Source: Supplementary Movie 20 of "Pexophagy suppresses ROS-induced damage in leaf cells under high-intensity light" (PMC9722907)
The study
The authors expose Arabidopsis thaliana plants, wild type and autophagy-deficient atg mutants, to light of different intensities and examine what happens to peroxisomes in leaf cells and what part autophagy and the vacuole play.

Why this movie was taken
It belongs to the isolated-vacuole experiments. Vacuoles were isolated from plants expressing RFP-PTS1 (peroxisomes) and Venus-VAM3 (vacuolar membrane) after high-intensity blue and red LED light (1000 µmol m−2 s−1; 5 h in the related main figure). The two frames supplied show one grey panel with no colour, probably the transmitted-light (Nomarski) view, so the fluorescent markers cannot be read from them. The movie's own legend was not available: whether the vacuole is from wild type or the atg7 mutant is unsure. The printed clock runs from 00:00 to 01:55, probably minutes:seconds. A scale bar is drawn, but its length is not known.

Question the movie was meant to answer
How are peroxisomes positioned relative to the isolated vacuole and its membrane, and does this change over time?

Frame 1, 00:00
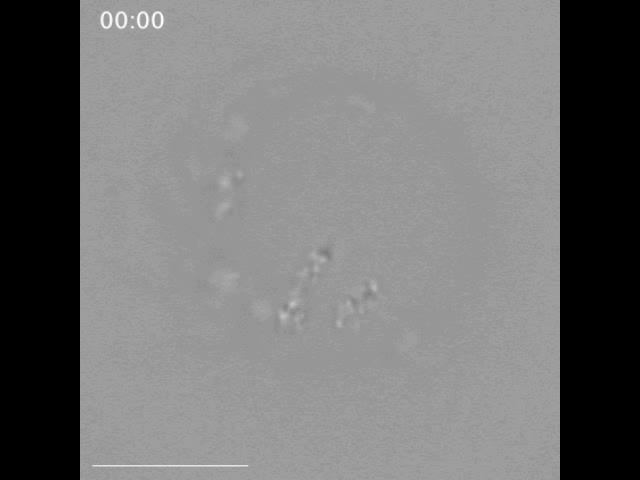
A central vacuole, freed from a light-stressed leaf cell, has rounded into a sphere, as expected when osmotic pressure fills a bag of membrane (the tonoplast) no longer confined by cytoplasm and wall. Its edge is a vague halo, mainly because we look far from its widest level: a fluorescence recording of what appears to be the same vacuole (Supplementary Movie 19; same clock, same clusters) shows a Venus-VAM3 ring only about 70% as wide as this halo.

In an intact leaf, peroxisomes lie in the thin cytoplasm around this vacuole, where they process photorespiratory glycolate and break down the hydrogen peroxide this produces. Strong light can damage them, and autophagy is known to deliver worn peroxisomes to the vacuole's hydrolases; ATG7 supports this by helping attach ATG8 to lipid. Isolation strips away most cytoplasm, so the experiment asks whether remaining peroxisomes are inside the sap or held on the tonoplast.

The vacuole appears intact and carries two elongated, granular clusters, plus looser bodies blurred at other depths. RFP-PTS1 coincides with both clusters, so they are very probably aggregated peroxisomes; the blurred bodies carry little signal at this level. The long cluster's outer part lies at the tonoplast ring and its inner end well inside it, but so near the cap of the sphere the membrane slopes across the viewed slice, so lumen and membrane cannot yet be separated. Motion should help: free contents would jiggle and drift, whereas tethered ones should stay put or move along the membrane.

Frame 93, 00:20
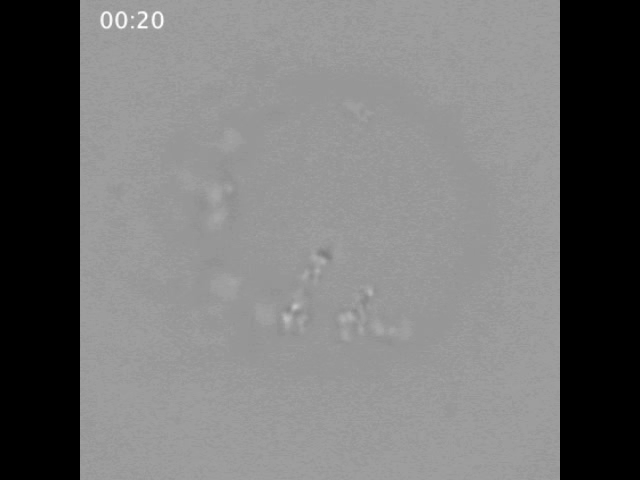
The vacuole stays intact and most of its peroxisome clusters keep their places, which suggests they are held rather than floating free. Over 20 seconds, a loose peroxisome-sized particle in watery sap would be expected to wander a few micrometres, yet the long cluster nearer the centre keeps its position and much of its granule pattern. It blurs at 00:05 and recovers; the Venus-VAM3 ring in the companion recording shrinks and widens again over the same steps, so the viewed level dipped toward the cap and returned. The bodies along one flank shift only slightly while blurred, which the change in depth could account for.

The neighbouring cluster is more flexible: its lower granules spread apart, and a short row of bodies becomes visible beside it, reaching toward the edge. The row is still soft and carries no clear RFP-PTS1 signal, so it probably lies at a slightly different depth rather than having arrived. Loose links between peroxisomes, or a strip of residual cytoplasm on the tonoplast, could allow this reshaping without dispersal. Which side of the membrane the clusters occupy remains open.

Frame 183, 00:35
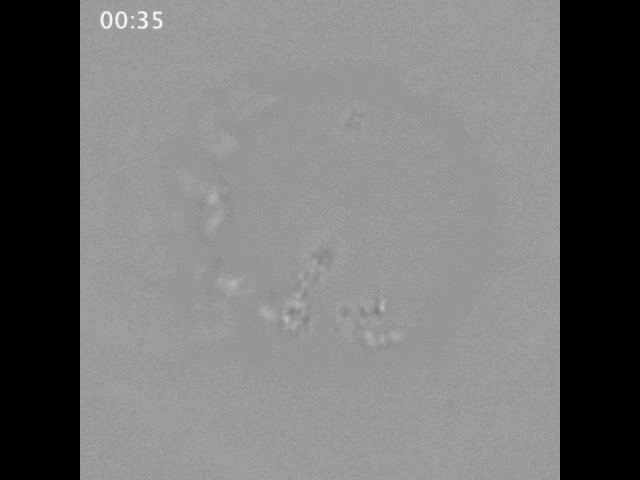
The vacuole keeps its shape and its peroxisome clusters stay in place, with only local reshuffling. The long cluster now reads as a continuous chain: fine granules bridge its middle, and in the companion recording RFP-PTS1 beads run from the Venus-VAM3 ring to a point more than half a radius inside it. Its outer end therefore sits at the tonoplast, while its inner end either hangs into the sap or lies on membrane curving away toward the cap.

In the neighbouring cluster, the granules shift between one five-second view and the next: the uppermost body moves toward the vacuole's edge while the short row stays close by. Passive jostling of loosely linked bodies could explain this. It needs no motor transport, which would in any case depend on ATP and actin that isolation may have removed.

Bodies along the flank sharpen while the long cluster's inner end loses bright contrast. The Venus ring widens by about a sixth from 00:20 to 00:35 with much less change in the vacuole's halo, so the viewed level is moving toward the equator rather than the vacuole swelling. Bodies nearer the edge coming into focus together fit attachment to a curved tonoplast.

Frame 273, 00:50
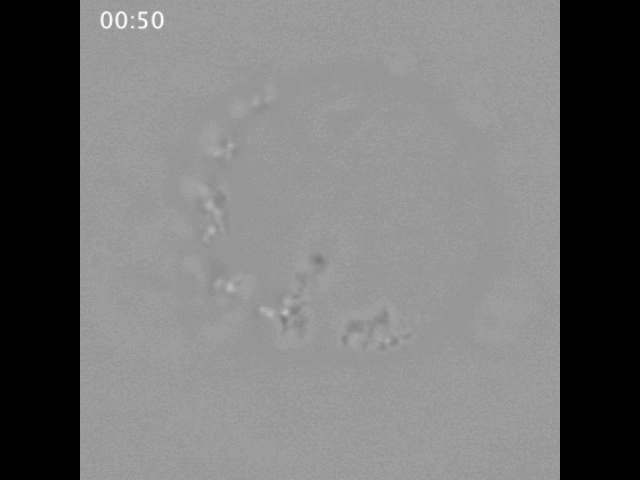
The vacuole holds its round form and keeps its peroxisomes in an ordered arrangement, most simply explained by material held at a curved surface rather than scattered through the sap. Between 00:40 and 00:45, bodies along one flank resolve into granular clumps strung in an arc, while the long cluster's inner end blurs into a dark spot and the small patch near the upper pole fades. The Venus-VAM3 ring in the companion recording widens at the same time, so this opposite change is a further shift in depth toward the equator, not new arrivals or loss. The newly sharp flank clumps carry RFP-PTS1 and lie on the ring, which places these peroxisomes at the tonoplast.

The long cluster behaves differently. Its base keeps RFP-PTS1, while its inner end has left the slice except for a faint Venus-positive spot joined to the base by a thin Venus-positive strand. Tonoplast drawn inward along the chain could give this, though a membrane remnant stuck to the cluster would look similar.

The neighbouring cluster changes from separate granules to a darker, joined-looking outline but stays put, so fusion need not be invoked. Nothing visible indicates degradation or tonoplast rupture.

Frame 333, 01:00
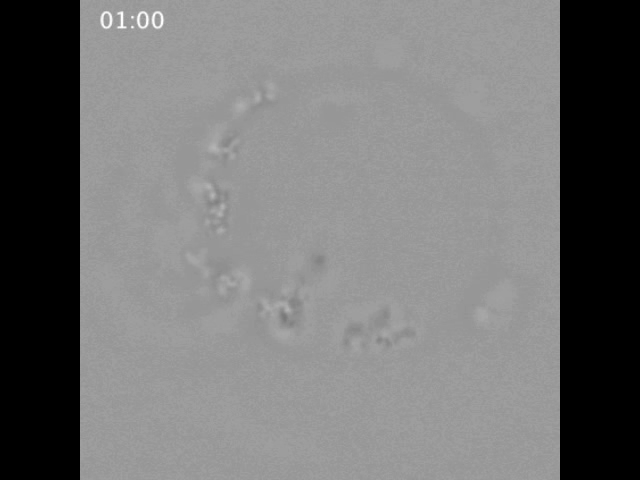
The vacuole stays round, and its peroxisome clusters now look more like groups of separate small bodies than solid masses. Between 00:50 and 00:55 the middle flank clump resolves into a stack of rounded granules, a short tail appears running outward from the clump below it, and pale bodies emerge near the opposite edge; by 01:00 little else has moved. These changes came together while the long cluster's inner chain blurred to its dark end spot and the companion Venus-VAM3 ring widened again, so they reflect another step in viewed depth.

The middle clump's RFP-PTS1 signal lies on the ring, and the tail carries a spot just outside it. The base of the long cluster lies inside it, by up to a quarter of the ring's radius, so the peroxisomes are not confined to one smooth surface.

Each granule could be one peroxisome in a cluster. In other studies, Arabidopsis *atg2*, *atg7* and *atg18a* mutants have aggregated peroxisomes, which points to failed autophagic clearance (PMC3986517), but the genotype is unknown here, so that link is only a guess. The clumps show neither dispersal nor shrinkage that would suggest digestion over these ten seconds.

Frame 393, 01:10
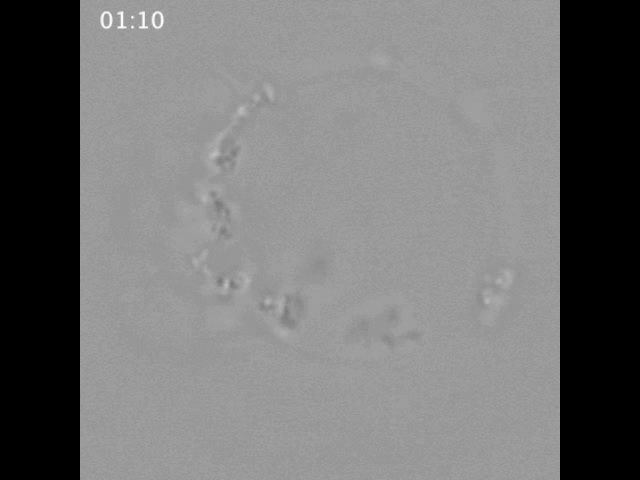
The vacuole's peroxisome clusters now line up with its boundary, strong support for association with the tonoplast rather than suspension in the sap. Parts of the vacuole's outline sharpen into a thin line that matches the Venus-VAM3 ring in radius, and most flank clumps follow that curve. Pale bodies at the opposite edge resolve into a granular cluster close to the rim, while the long cluster's inner dark spot and the neighbouring cluster fade. These linked changes, stepwise at 01:05 and 01:10, fit viewing close to the equator; the middle clump's bright granules turning dark is probably also a focus effect.

The companion recording adds which way the clusters lean. RFP-PTS1 in the forked tail lies outside the ring, in a Venus-positive protrusion, while the basal cluster and part of the middle clump lie inside it. At many clusters Venus-VAM3 is brighter than along bare tonoplast, as folded or extra membrane around peroxisomes would give, although some overlap from the RFP signal cannot be excluded.

A fine strand along the rim becomes continuous between the uppermost row and the clump below, where the Venus signal is broad, so it is at least partly tonoplast. The clumps keep their order with no clear dispersal, so nothing indicates active transport or digestion.

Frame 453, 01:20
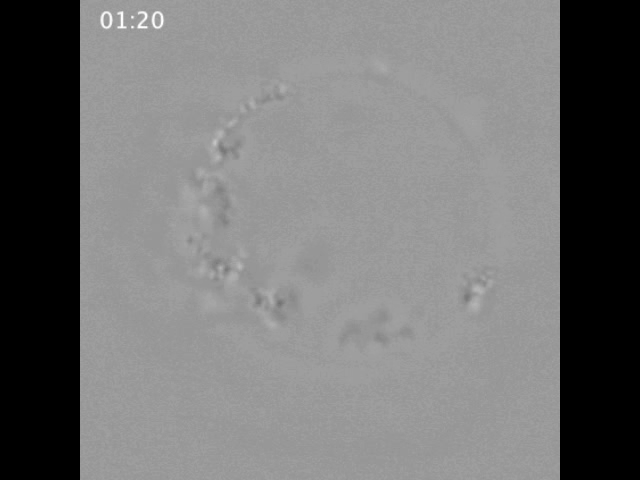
The vacuole now appears to turn slightly, carrying its attached peroxisomes with it. From 01:10 to 01:20 the uppermost row moves along the rim by several degrees and the flank clumps follow more slowly in the same rotational sense, keeping their order. Freely suspended particles would be expected to move independently. A few degrees of passive turning or drift is enough to explain this, without motor transport along the tonoplast.

The cluster at the opposite edge moves mainly inward rather than around the rim, so a simple in-plane turn is not the whole story. Sideways drift of the Venus-VAM3 ring accounts for roughly half of that inward shift; tilt or a small change in depth probably contributes the rest. Its granules and the uppermost row sharpen mainly between 01:15 and 01:20, as the middle flank clump and the long cluster's inner spot blur, again pointing to depth.

The rim strand now resolves into small granules that carry RFP-PTS1 along the Venus-positive boundary, so it is a row of peroxisomes strung on the tonoplast rather than bare membrane seen edge-on. The basal cluster, by contrast, lies about a quarter of the ring's radius inside the boundary, with Venus signal around it.

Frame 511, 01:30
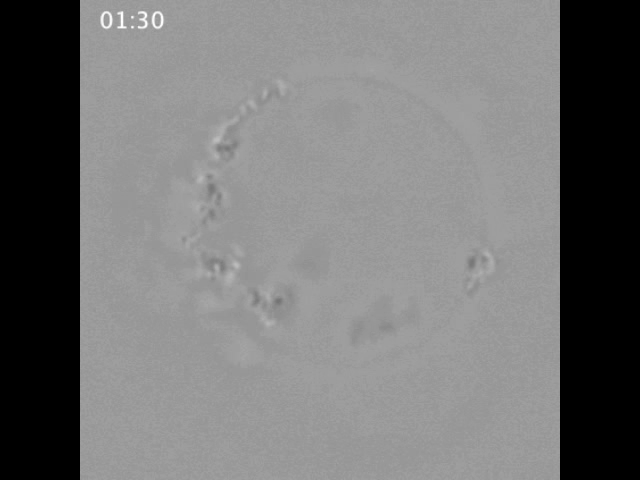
The vacuole's attached peroxisome clusters are now shifting relative to one another, so the tonoplast is probably not carrying them all as one rigid sphere. From 01:20 to 01:30 the cluster on the far side travels along the rim by about a sixth of the vacuole's radius, changing from a compact clump to a looped group with a short trail. The flank clumps hardly move, so the simple whole-vacuole turn suggested earlier no longer suffices. Loosely attached clusters could slide in a fluid membrane, with no need for motors, although tilt or refocusing could account for part of the movement.

The middle flank clump resolves into separate granules nearer the rim, while the cluster at the base fades, a small change of level. The Venus-VAM3 ring keeps its width, so we remain close to the equator.

The forked tail reaches outside the tonoplast's curve, and in the companion recording its outer end holds RFP-PTS1 within Venus-positive membrane beyond the ring. These peroxisomes therefore sit in a small outward fold or a membrane-bearing remnant of cytoplasm. The cluster beside the base stays well inside the ring with Venus signal around it, so the boundary bends, or carries attached membrane, on both sides. The vacuole's outline stays intact.

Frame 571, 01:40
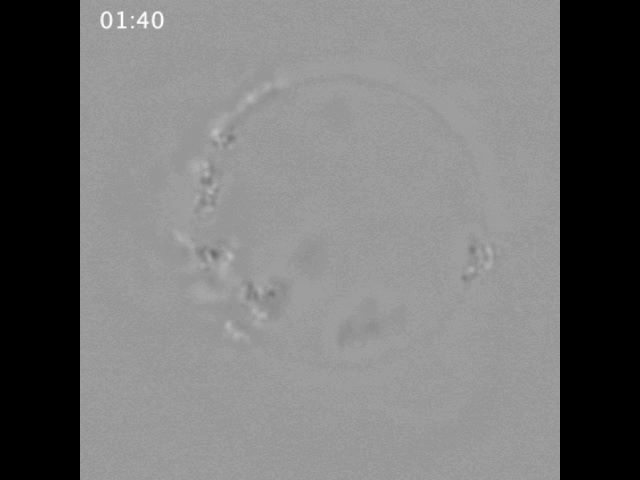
The vacuole's attached peroxisome clusters are now travelling over an otherwise steady sphere, still in order. From 01:30 to 01:40 the flank clumps and the far-side cluster both creep toward the vacuole's upper pole, by only a few hundredths of its radius, while the basal clusters shift toward the flank; the upper outline barely moves and the Venus-VAM3 ring stays centred. Simple in-plane turning would send opposite sides in opposite directions, so tilt, slow sliding in the fluid tonoplast, or both are more likely, passively driven.

The short tail still extends past the curve of the vacuole's boundary. Only faint Venus signal now lies beyond the ring there, with RFP-PTS1 just inside it, so the protruding part is membrane whose peroxisomes have moved inward or left the slice. Material thus lies on the outer face at this spot; that does not place the other clumps.

A pair of bodies near the base sharpens from an existing haze, and the uppermost granules blur into a smooth strand, so both are probably depth changes, not arrival or fusion. Peroxisome clusters on the rim remain RFP-bright, the sap carries no RFP above the surrounding medium, and the tonoplast shows no rupture.

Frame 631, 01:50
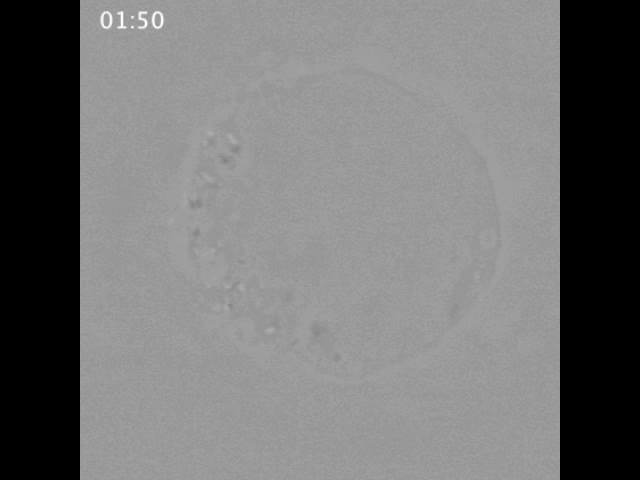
The vacuole remains a closed sphere, with small bodies lining its edge and little visible in the central sap. Until 01:45 change is modest: the upper rim strand resolves into beads again and the far-side cluster fades as it shifts down the rim. In the companion recording that cluster loses nearly all its RFP-PTS1 signal within one five-second step but keeps some Venus-VAM3 membrane; leaving the slice explains this better than digestion, which would hardly be so fast.

By 01:50 scattered granules replace the flank clumps and the outline is clearer, though only about 2% wider. Rapid osmotic swelling that small would not rearrange nearly every body at once, so a sudden change of viewing depth is more likely. Individual granules cannot be matched across it, so this is not evidence that the clusters dispersed or were digested.

Most granules now appear just inside the visible boundary. They could lie within the sap or in a thin cytoplasmic layer whose outer edge we are seeing. The companion recording stops at 01:45, so no marker tells which of these new bodies are peroxisomes or where the tonoplast lies at this level.

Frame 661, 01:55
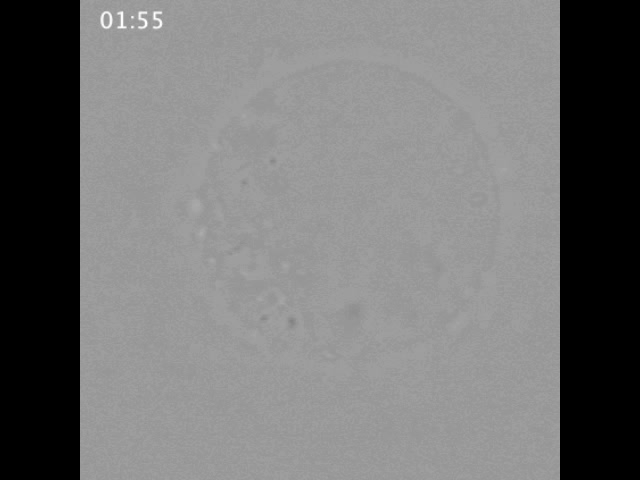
The vacuole ends the recording as an intact sphere, its bodies still concentrated along the same flank and base while the central sap stays mostly clear. By 01:55 nearly all the bodies seen at 01:50 are replaced by a different, blurrier set, some farther in from the edge, and the outline has shifted toward the upper pole by somewhat less than a tenth of its radius with hardly any change in width. This is probably another step in depth plus a little drift. On a curved tonoplast, bodies above or below the equator would appear inward of the rim without being loose in the sap. Water loss through aquaporins would shrink the vacuole, but its width hardly changes and its bodies are replaced too abruptly.

A small ring-shaped body near the opposite edge may be the pale ring seen before, moved and inverted in contrast, but the match is uncertain. Across the movie, the main clusters up to 01:45 are peroxisomes by their RFP-PTS1 signal in the companion recording, held at the Venus-VAM3 tonoplast, with one group reaching outside its curve and another well inside it. The bodies at 01:50 and 01:55 have no marker record and cannot be assigned.

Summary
In a leaf cell, the tonoplast encloses watery, hydrolase-rich sap, and peroxisomes lie in the thin cytoplasm outside it. Autophagy is known to carry damaged peroxisomes across this boundary for digestion. Here an isolated vacuole stayed round and closed from 00:00 to 01:55, so its tonoplast probably held its osmotic pressure. A fluorescence recording that appears to show the same vacuole up to 01:45 (Supplementary Movie 19) identifies its main granular clusters as RFP-PTS1 peroxisomes.

Most apparent change before 01:10 comes from depth. The companion Venus-VAM3 ring widens about one and a half times from 00:00 to 01:10 with far less change in the vacuole's halo, so the view moves from near the cap toward the equator. Clusters kept their order throughout. At 01:10 the flank clusters lined up with the boundary, joined in part by a strand that proved at 01:20 to be a row of peroxisomes. From 01:20 to 01:40 the clusters crept in a partly coordinated way over a nearly steady sphere, which passive tilt or sliding could explain without motors. At 01:50 and 01:55 nearly all visible bodies were replaced abruptly, most likely by a change of depth. Neither rupture nor clear digestion was visible, although two minutes is short for seeing degradation.

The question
This movie alone answers partly; read with its companion, it answers better. Peroxisomes sit mainly at the tonoplast, often where Venus-VAM3 is brighter than on bare membrane. Some lie outside its curve, in the tail (01:10 to 01:35), and a basal cluster lies about a quarter of the radius inside it (01:20 to 01:40) with Venus signal around it. The association persists to 01:45, while positions change slowly, most clearly from 01:20 to 01:40. The jumps at 01:50 and 01:55 cannot be read as relocation. It remains unproven whether the inner cluster is enclosed by tonoplast, on an invagination, or free in the sap with membrane stuck to it. Genotype is also unknown, so the role of ATG7 cannot be judged here.

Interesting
Peroxisomes inside the ring with Venus-VAM3 membrane (00:50 to 01:45) could be in tonoplast folds, as in microautophagy, where tonoplast invaginates around cargo (in starved plant cells, PMC6901504). Deformation during isolation is an alternative, and confidence is moderate. Three-dimensional stacks or electron microscopy would show whether the fold is closed.

A beaded strand links clusters along the rim (01:10 to 01:45). At 01:20 its beads carry RFP-PTS1 and follow the tonoplast, so I am fairly sure they are peroxisomes, but what spaces them is a guess. Labelling actin and ER, or pulling one cluster with optical tweezers, would test for a physical link.

The clusters creep without scattering (01:20 to 01:40). They may slide as rafts on a fluid tonoplast, but tilt is equally plausible, so confidence is low. Tracking them in three dimensions against a tonoplast mark, with and without ATP and latrunculin, would separate tilt, passive sliding and actin-dependent transport.

